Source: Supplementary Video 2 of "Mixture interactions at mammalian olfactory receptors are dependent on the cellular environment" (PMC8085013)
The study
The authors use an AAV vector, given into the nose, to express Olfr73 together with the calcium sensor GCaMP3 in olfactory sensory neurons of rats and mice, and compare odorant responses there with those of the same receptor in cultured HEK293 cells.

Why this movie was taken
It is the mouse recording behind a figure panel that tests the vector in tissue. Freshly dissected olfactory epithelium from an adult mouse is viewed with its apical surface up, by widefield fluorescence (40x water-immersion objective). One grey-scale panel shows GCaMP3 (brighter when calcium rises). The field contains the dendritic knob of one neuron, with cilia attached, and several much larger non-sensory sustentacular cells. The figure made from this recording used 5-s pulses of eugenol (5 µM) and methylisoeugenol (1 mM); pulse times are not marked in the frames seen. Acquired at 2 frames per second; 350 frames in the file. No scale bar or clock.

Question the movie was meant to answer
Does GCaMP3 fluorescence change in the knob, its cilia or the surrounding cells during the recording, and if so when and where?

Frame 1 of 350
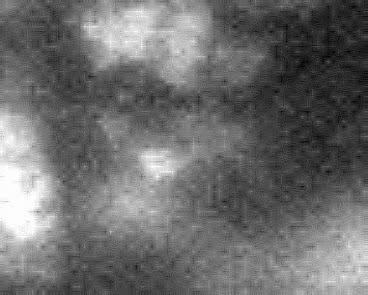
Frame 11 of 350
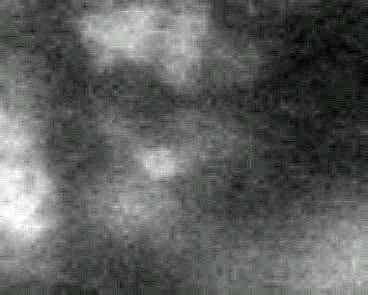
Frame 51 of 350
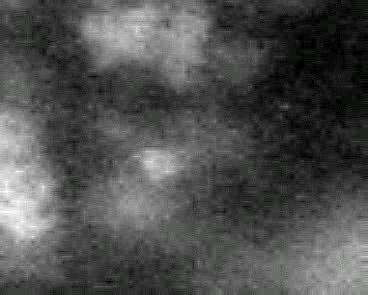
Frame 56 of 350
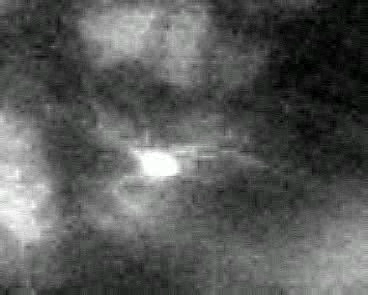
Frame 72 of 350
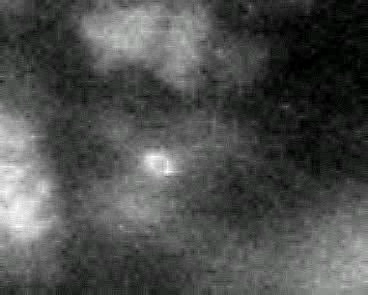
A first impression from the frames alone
One non-sensory cell fires repeated, self-contained calcium flashes throughout, mostly while the neuron rests. Seen: GCaMP3 signal in the same patch rises and fades about 14 times, from the first seconds to about 157 s. Peaks fall near 3, 23, 31, 42, 57, 71.5, 80, 106.5, 118.5, 130, 139.5, 145.5, 150 and 157.5 s. The flashes neither need nor reliably produce a knob response. Bleaching cannot restore brightness, and focus drift should also alter the adjoining cells. Known from other work: sustentacular cells release store calcium through phospholipase C and IP3 when ATP acts on them. Inference: this is repeated store release in a sustentacular cell, or possibly a microvillar cell, driven from within or by local ATP. The background explains odorant responses only.

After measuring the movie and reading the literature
Supporting cells beside a smell neuron flash repeatedly
In living mouse nose tissue, a patch that is probably a supporting cell brightened 14 times on its own schedule and a second one 6 to 9 times, a behaviour the paper's own movie legend already mentions; its cause was not tested.

What cannot be settled comes first: this movie has no cell marker, no drug and no calcium-blind control in tissue. Cell identity is therefore likely rather than shown, and mechanism is untested.

The neuron is the intended subject, but a blurred patch at the left border also lights up and fades, and all 14 reported flashes are there. They survive local background subtraction and stimulus-glare subtraction, while blank regions give none and the knob gives its two responses. Their position is fixed, and the adjoining bright cell gives none.

Two parts of the reader's description fail. Of five testable non-neuronal regions, two flash clearly, not one: the patch, and a lower-left region with 6 to 9 events. A top cell is too weak to count. And the flashes do not avoid the neuron's activity: 3 of 14 overlap it, 2.5 expected. The patch does flash just after the first response but not at the second, and shows no stimulus locking. Its weak late correlation with the lower-left region (p about 0.03) means independence is not proved.

The rat movie repeats the behaviour: three of three sharp, knob-less cells flash 7, 6-7 and 12 times.

The best explanation is spontaneous calcium transients in a sustentacular cell (about 70%). The vector does transduce such cells. A TRPM5 microvillous cell is the main rival; these oscillate spontaneously and a purinergic blocker does not stop them. An out-of-focus bursting neuron is less likely: its published rate matches, but a neuron carrying this receptor should have answered both pulses. IP3 store release is established for ATP-stimulated sustentacular cells; here it is inference.

Rates carry a caveat: the legend's 2 frames per second disagrees with the axis of Fig. 2D, and rat Fig. 2B disagrees with its movie in the other direction.

The paper already states the phenomenon in its supplement legend. Figs 1-4, supplementary Fig. S1 and the tissue Methods give no trace, count or mechanism for it; Fig. 2C shows a patch at about this position, unlabelled. What is added is a count, timing and artefact checks, so the value is modest.

One lead runs against the legend. One of three sharp rat cells flashed after each of three eugenol pulses (family-wise p 0.019), but the test was chosen after seeing the data, and a solution jet could act mechanically. Vehicle-only pulses would separate these.

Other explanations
1. TRPM5 microvillous cell (~15%). For: 30% oscillate spontaneously in mouse epithelium at 0.005-0.033 Hz, insensitive to PPADS and lost without external calcium (PMC5869921). ~0.043 Hz on the figure's axis is just above that range; 0.08 Hz is well above. Against: the authors' label, and broad flashing cells in the rat. If true, the ATP/P2 explanation is disfavoured.
2. Out-of-focus bursting olfactory neuron (~10%). For: 6.4% of Olfr73 neurons burst at 0.08 +/- 0.03 Hz, the patch rate at 2 fps. Against: transduced neurons carry Olfr73, and the patch missed the second response. For comparison, two blurred rat regions (c4, c5) rise after all 3 of 3 pulses, as an out-of-focus responding neuron might; their identity is unknown. No cilia in the patch footprint.
3. Glare, focus or bleaching (<3%). Glare is real at the two responses, but events survive its subtraction.
4. Moving debris (<2%): centroids fixed.
5. Dissection, light or sensor overexpression as a contributing cause (~40%, not exclusive). For: the lower-left region's clear flashes start only at frame 197. Not testable here.

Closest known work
Nearest: PMC8085013, the source (opened): same movie and same statement in words. Left as new: only the count, timing, footprints and artefact checks.
PMC5869921 (passages opened): same - spontaneous calcium oscillations in a non-neuronal mouse olfactory cell; differs - TRPM5 microvillous cells, slower, external-calcium dependent.
PMC3176191 (passages opened): same - P2Y/PLC/IP3 calcium rises in mouse sustentacular cells; differs - agonist-evoked; 'spontaneous' and 'oscillat' gave no passages.
PMC4040167 (opened; only its reference list matched): cites Hegg, Irwin and Lucero 2009, Glia, on store-mediated calcium signalling in mouse sustentacular cells, not found in the open set and not read.
PMC10795008, PMC3444318 (abstracts only): constitutive ATP release in mouse olfactory epithelium.
PMC6514437 (abstract only): spontaneous calcium transients in supporting cells of neonatal mouse utricle.

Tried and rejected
Bleaching, repeated frames, drift, glare and debris as causes of the patch flashes: rejected. Stimulus locking of the patch: none. Top cell as a third flashing mouse cell: withdrawn after glare subtraction left 1-3 events. Patch/lower-left coupling: weak, partial-record p ~0.03, not claimed. Patch/bright-cell correlation (0.33 whole movie) falls to 0.15, p = 0.17, after frame 180; attributed to shared trend and glare. Cell size as an identity test: rejected because the patch is blurred and cut off.

